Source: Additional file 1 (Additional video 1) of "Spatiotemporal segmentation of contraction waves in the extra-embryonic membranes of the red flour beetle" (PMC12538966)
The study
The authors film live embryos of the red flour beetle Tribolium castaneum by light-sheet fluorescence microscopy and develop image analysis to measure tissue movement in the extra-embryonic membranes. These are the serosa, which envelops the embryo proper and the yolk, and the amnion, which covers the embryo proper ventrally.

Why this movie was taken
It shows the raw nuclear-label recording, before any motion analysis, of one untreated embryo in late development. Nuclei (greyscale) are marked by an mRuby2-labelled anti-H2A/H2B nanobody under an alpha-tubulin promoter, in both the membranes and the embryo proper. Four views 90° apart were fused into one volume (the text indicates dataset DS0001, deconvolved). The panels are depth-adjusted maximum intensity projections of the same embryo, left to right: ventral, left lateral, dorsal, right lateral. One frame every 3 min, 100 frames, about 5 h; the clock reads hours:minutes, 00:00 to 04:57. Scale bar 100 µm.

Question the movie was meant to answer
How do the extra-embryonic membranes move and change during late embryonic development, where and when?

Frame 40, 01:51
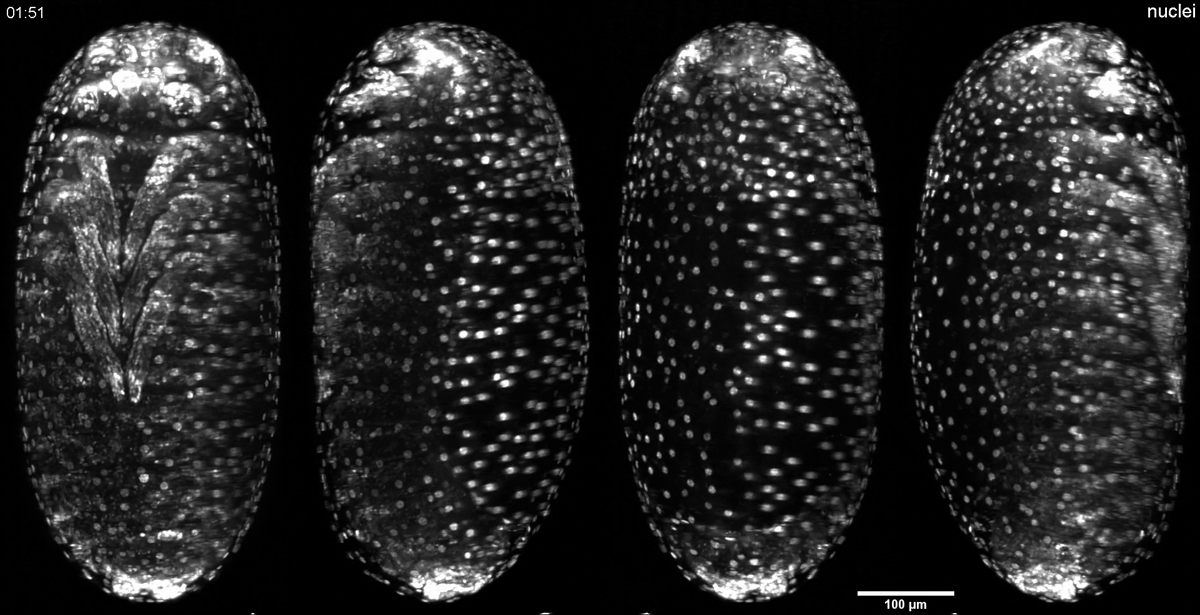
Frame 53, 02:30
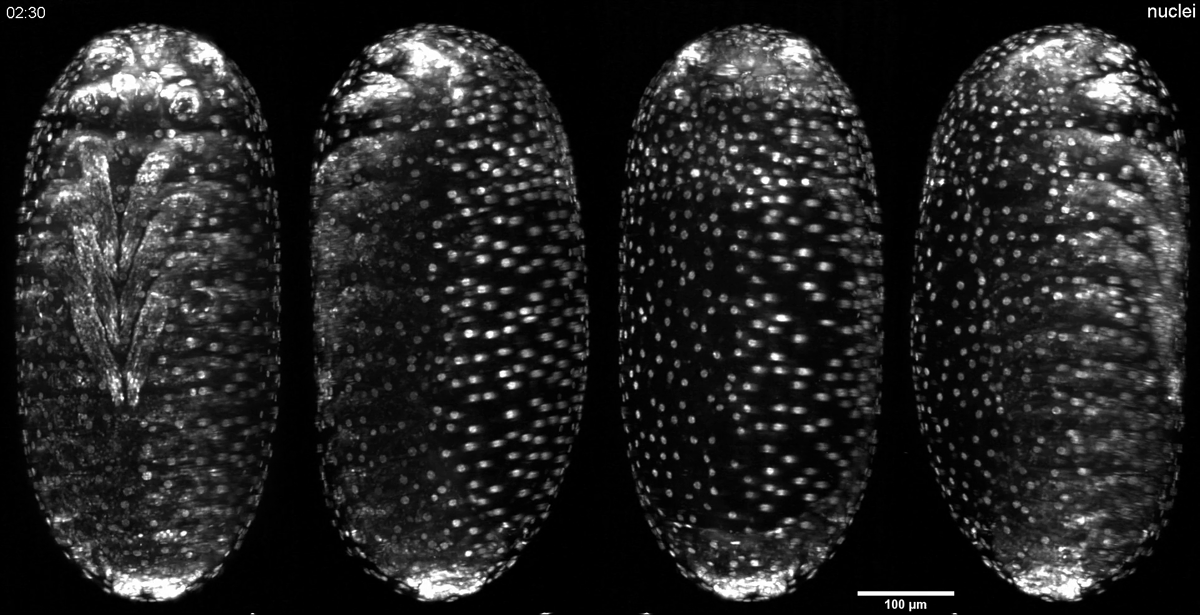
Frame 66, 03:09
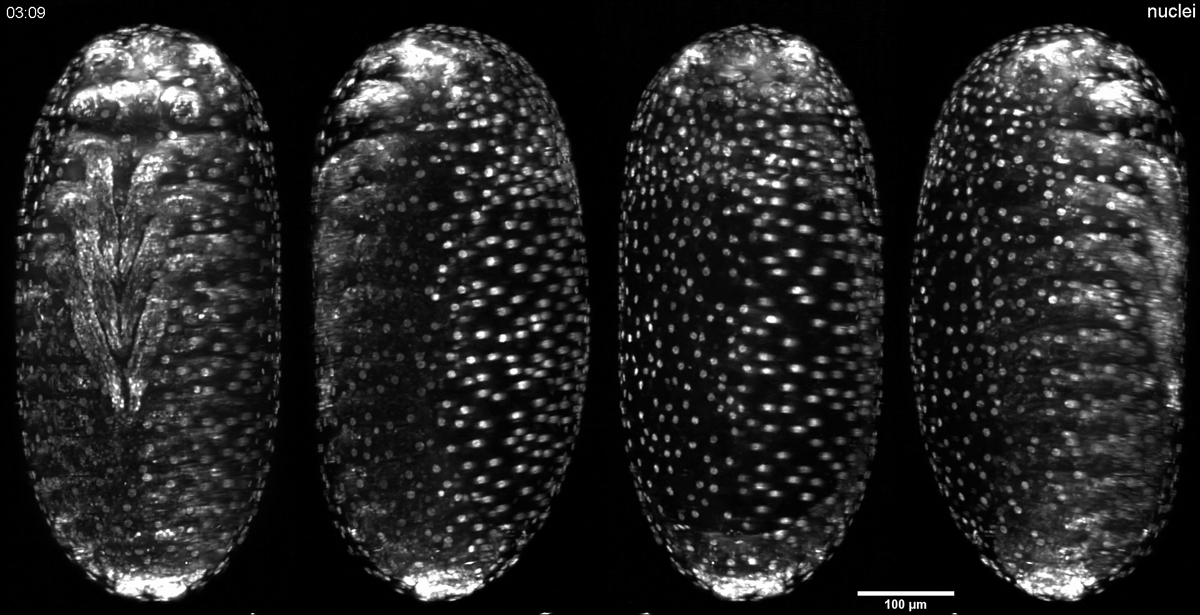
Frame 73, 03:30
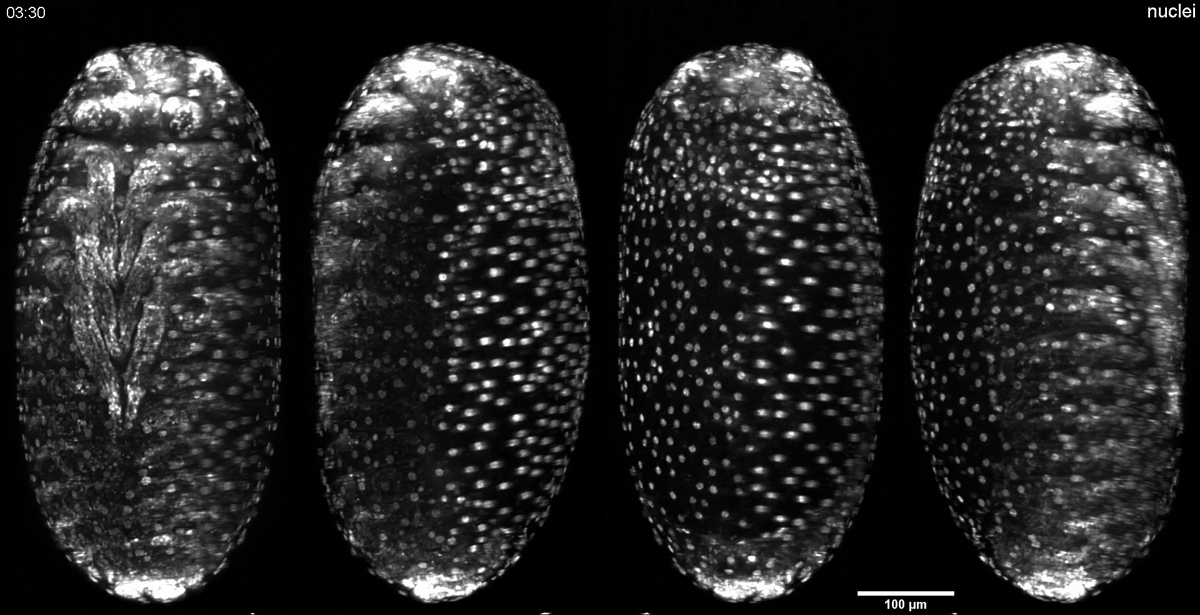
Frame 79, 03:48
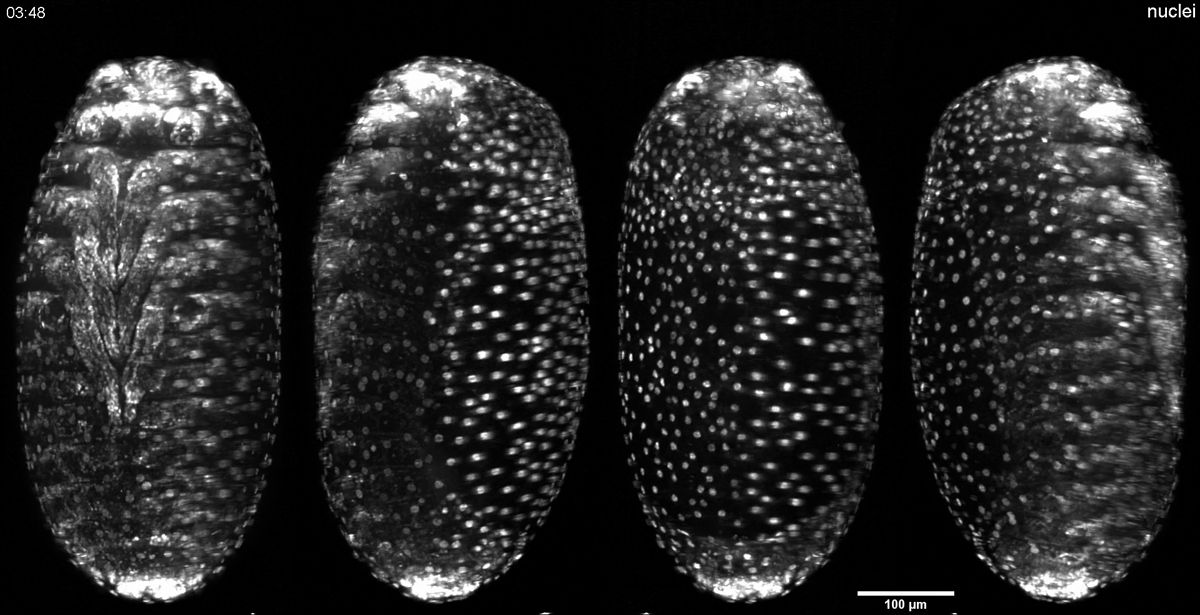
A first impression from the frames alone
Accelerating train of out-and-back membrane pulses before rupture. Seen: after more than an hour of near stillness, flank serosal nuclei slide posteriorly and ventrally by about 5-10 µm and return dorsally and headward. Onsets are near 01:15, 02:03, 02:36, 03:09, 03:36 and 04:00 (48, 33, 33, 27 and 24 min apart), and later pulses are generally larger. The sixth ends in the opening. Established: rupture and serosal contraction drive withdrawal in Tribolium, but the background does not mention rhythmic movement of the closed membrane. Inference: a contractile oscillator, a tug-of-war between ventral and dorsal membrane, or rhythmic embryonic muscle activity may load the sheet until it fails. The first stroke is away from the later gathering site, which simple dorsal tightening does not explain.

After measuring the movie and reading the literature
Membrane waves before rupture: already this paper's subject
Before the membranes around a beetle embryo tear open, they slide out and back in a series of pulses; this is real but is exactly what the source paper set out to report, and the claimed speeding-up is not consistent in sibling embryos.

The beetle embryo lies inside a closed outer membrane, the serosa, which later tears and withdraws to the back. The first reader saw the closed sheet slide out and back in pulses that came faster and larger before the tear.

What is untested comes first. Nothing here measures force, blocks muscle or separates the two membranes, so the cause remains inference, and so does the idea that pulses load the sheet until it fails.

The pulses are seen. Membrane nuclei are nearly still for over an hour (at most 1.3 µm per 3 min), then peak five times, at 01:24, 02:12, 02:45, 03:18 and 03:45. A sixth surge at 04:09 becomes the rupture. All occur on both flanks in mirror image, and 5 of 5 survive subtraction of posterior-pole motion. Excursions in the second to fourth pulse are 8-10 µm against at most 4.3 in quiet windows; the first is only just above noise. Intervals are 48, 33, 33, 27 and 24 min. Growth is not steady, and around 03:30 the whole embryo settles backward, so the fifth pulse is not a clean return.

During the outward stroke the left ventral-posterior membrane converges in 5 of 5 pulses while the mid-flank stretches in 4 of 5. A local pull there would explain why the first stroke moves away from the later gathering site. The right posterior patch did not show this clearly.

None of this is new. The waves are the paper's subject. This movie's legend gives the first wave at 01:21 and rupture at 04:06; the figures plot five waves before rupture in this embryo, the moving convergence, and waves in 8 further embryos. The 4 other movies show the same waves in the same embryo.

The part not stated is acceleration: the authors call the frequency roughly constant. By eye in Fig. 2, early shortening is clear in 2 of 6 siblings, absent in 2 and mixed in 2; amplitude rises in 2 of 6. It is a feature of this embryo, not a rule.

The authors' travelling contraction is the best explanation, about 75%. Dragging by the embryo, about 20%, is weakened because the lateral embryo moves a third as far or less in the second to fourth pulses, but the two peak together at this sampling, so it is not excluded. Earlier work called serosal nuclei static from hourly tracks, which would miss these movements, by my inference.

Verdict: confirmed, already the source paper's central result, low interest.

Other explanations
1. Embryo muscle or body movement dragging the membrane, about 20%. For: the paper mentions twitching of the embryo proper; embryo motion correlates with membrane motion (r 0.46-0.70); head moves 9-13 µm in the windows of the fourth and fifth pulse. Against: the lateral embryo moves only 2.0-2.9 µm in the second and third pulse, little above its quiet maximum of 1.0-1.7; best lags put the legs 3-6 min after the membrane and the lateral embryo 0-3 min after, never before. The left-flank-to-head lag (-15 min, r 0.47) goes the other way but is ambiguous: head peaks (03:18, 03:30, 03:48) coincide with or follow the nearest flank peaks.
2. Drift or fusion fault, about 2%: excluded by mirror-symmetric motion and reference subtraction; single-view embryos show waves too.
3. Light-induced response, about 3%: no low-light control; waves occur under two illumination set-ups.
4. Serosa-amnion tug-of-war: a form of the lead explanation, not testable with this label.
5. Acceleration as a rule: not supported. By eye from Fig. 2 (frames of 3 min): DS0006 12,9,8,8,8 and DS0007 16,12,7,8,8,7 shorten early then hold; DS0005 15,14,17,14,16 and DS0008 about 8 throughout are regular; DS0003 14,16,15,10 and DS0004 24,13,17 are mixed. So clear early shortening in 2 of 6. Rising amplitude in 2 of 6 (DS0003, mostly DS0004).

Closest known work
Nearest: PMC12538966 (source, opened): same embryo, same waves; all that is left is unequal spacing, which it plots but calls roughly constant. PMC4786423 (opened at passages): Tribolium membranes live; serosa contracts autonomously without rupture after Tc-zen2 RNAi; serosal nuclei called static until rupture from hourly tracks; no wave or pulse found with my search words. PMC11274815 (opened by word search, no match for pulse, oscillation or rhythm). Abstracts only: PMC4656187 (amnioserosa cell fluctuations of 1.5-6 min, faster and cell-scale), PMC3174941 (RhoGEF2 and amnioserosa pulsation).

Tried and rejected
Full-resolution flow returned nothing and was rerun at half resolution. Lag analysis did not settle cause. Right posterior patch strain was weak and inconsistent (-2.8 to +1.0 %/step), so the 5 of 5 convergence holds for the left side only. Fig. 2 could not be digitised, intervals are by eye. Brightness masks over the embryo include some overlying membrane nuclei, so embryo motion is not cleanly separated.

